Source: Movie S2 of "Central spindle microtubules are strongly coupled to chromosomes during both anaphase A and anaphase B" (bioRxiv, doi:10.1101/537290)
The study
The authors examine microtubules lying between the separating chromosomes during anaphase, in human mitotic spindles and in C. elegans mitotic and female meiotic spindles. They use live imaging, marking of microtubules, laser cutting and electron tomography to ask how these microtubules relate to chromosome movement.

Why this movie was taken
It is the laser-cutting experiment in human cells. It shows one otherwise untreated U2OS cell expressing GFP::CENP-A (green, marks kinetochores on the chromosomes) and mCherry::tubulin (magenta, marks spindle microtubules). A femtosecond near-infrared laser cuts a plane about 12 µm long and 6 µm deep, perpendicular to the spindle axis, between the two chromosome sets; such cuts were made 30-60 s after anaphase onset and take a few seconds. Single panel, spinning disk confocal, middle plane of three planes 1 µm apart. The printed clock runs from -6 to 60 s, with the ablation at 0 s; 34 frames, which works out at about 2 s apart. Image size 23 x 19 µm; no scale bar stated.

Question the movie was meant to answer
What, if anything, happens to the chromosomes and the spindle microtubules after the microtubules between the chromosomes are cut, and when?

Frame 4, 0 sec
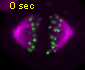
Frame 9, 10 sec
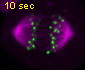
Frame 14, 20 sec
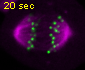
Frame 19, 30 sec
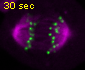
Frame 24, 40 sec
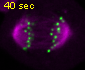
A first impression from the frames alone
Cutting the midzone stops anaphase A as well as anaphase B, and the two recover in sequence, not together. Seen: the kinetochore fibres look intact after the cut, yet kinetochore-to-pole shortening almost stops along with pole separation. Chromosomes then approach their poles again from about 20-30 s, while clear pole separation returns only from about 44 s. Established: anaphase A is usually explained by loss of tubulin from kinetochore-fibre ends, which should not need an intact midzone. Inference: the midzone may bear load for kinetochore-fibre shortening as well as for elongation. A weakly rebuilt midzone may hold the chromosomes before it can push the poles. A midzone coupled rigidly to chromosomes and poles would have restored both together, so the delay is informative. Transient laser damage to the kinetochore fibres is an alternative.

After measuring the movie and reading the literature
Midzone cut stalls spindle elongation; chromosomes still approach poles
In one human cell cut by laser between its two chromosome sets, the spindle stopped lengthening for about 42 seconds, while chromosomes in one half kept nearing their pole and those in the other half stalled, so movement toward the poles was slowed, not fully stopped, and the two movements fell out of step.

First, what is missing: this is one human cell in one plane. Three-dimensional pole tracking, more cut cells, an off-target cut and photomarking could not be done, and in the one other cut movie, a worm, the order of recovery did not repeat.

The first reader claimed that cutting the midzone arrests both anaphase movements and that they recover in sequence. Part of this survives. I followed 16 kinetochores and both poles. Chromosome separation falls from about 8 to 1.3 µm/min and picks up at about 24 s, reaching 4-4.7 from 30 s. Pole separation stops, shrinks slightly until 20 s, stays nearly flat to 42-44 s, then grows at 3.5. Seven of seven pole estimators agree on the sign of the shortening and regrowth. The uncut human cell shows no pause.

The claim that chromosome-to-pole shortening almost stops holds in one of two halves. The left stalls and resumes at about 14 s (10-28); the right keeps its speed. The mean is 1.0 µm/min (bootstrap 0.5-1.4), near the paper's uncut 1.2 but less than half of this cell's own three pre-cut frames. A restart at 20-30 s is therefore not established.

The reading I lean to, at 0.4, is that the midzone is a strut: without it, fibre shortening partly draws a pole inward. The right pole does move inward, but the left does not. The first reader's idea, that fibre shortening needs midzone load, stands at 0.35: counting the worm, three of four cut half-spindles slowed strongly, and the worm's poles did not come inward. Neither mechanism was tested.

As tubulin refills the gap, separation comes first from chromosome-to-pole movement (1.3 of 1.6 µm), then from the poles (0.9 of 1.1 µm). Pole focus drifts over the same period. The frame marked 0 s carries a jump worth 6-9 s of motion, so the clock probably omits cutting time.

The paper reports the stall and recovery but plots only chromosome-to-chromosome distance for cut cells (Figure 3A). Its stills show, by eye, equal spindle length at 0 and 40 s. The nearest opened paper finds anaphase A slower but running when elongation is blocked in human cells; in worms midzone ablation sped it up. What is left as new is an acute time course in one cell, worth tracking in the authors' six; the published version was not readable.

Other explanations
1. Midzone load is needed for fibre shortening (first reader). For: 3 of 4 cut half-spindles slowed (left human, both worm), and mean human kp is less than half of its own baseline. Against: 1 of 4 unchanged; mean human kp near the published uncut 1.2±0.2; baseline is 3 frames. 0.35.
2. Tilt or focus hides PP growth until 44 s. For: pole sharpness drifts in the same period. Against: hiding about 0.9 of 16.8 µm needs some 19 degrees, about 5 µm of depth between poles (inference); Figure 3A stills at 0, 8, 40 s show, by eye, equal length, though they may be this same spindle and so share the error. 0.15.
3. Laser damage to left kinetochore fibres. For: only one half stalls. Against: no visible fibre loss. No off-target human cut is shown. 0.10.

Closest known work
Nearest opened: PMC8098747 (by keyword), human RPE-1: EG5 inhibition with PRC1 depletion blocks spindle elongation while anaphase A 'was not stopped, although it was slower'. Same separation of A from B; it is chronic, with no cut or recovery. Left as new: only the acute time course, in 1 cell. PMC12621997 (opened), C. elegans: central-spindle ablation speeds and sustains chromosome-to-pole motion, opposite in sign to the slowing here. PMC13081819 (opened; abstract): pulling on mammalian midzone bundles shortens the spindle; no cut. PMC5684144 (opened): ablation in worm oocytes blocks segregation, an off-spindle shot does not. PMC5372008 (opened): review; a kinetochore freed from its sister can stop about 20 s before moving poleward. PMC1853238 (abstract only): Plk1 inhibition blocks B but not A. PMC6743361 and PMC5637511 (a guess at Vukusic 2017) not available.

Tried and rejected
Tests the claim needs that could not be run: more human cut cells, three-dimensional tracking of poles (one plane is given), an off-target cut, photomarking of kinetochore fibres. Drift: one background spot held steady after the cut; a second tracker wandered into the spindle and was discarded. First worm fit failed after 20 s, replaced by split centroids. S1 kinetochore grouping was noisy (3.9-5.6 µm/min), so its kp was not used and there is no uncut human kp from movies. Mean-kp breakpoint undetermined. By half at 44-60 s kp is left -0.85±0.16 and right +0.34±0.16, so 'fixed' holds only for the mean. No duplicated frames, little bleaching.

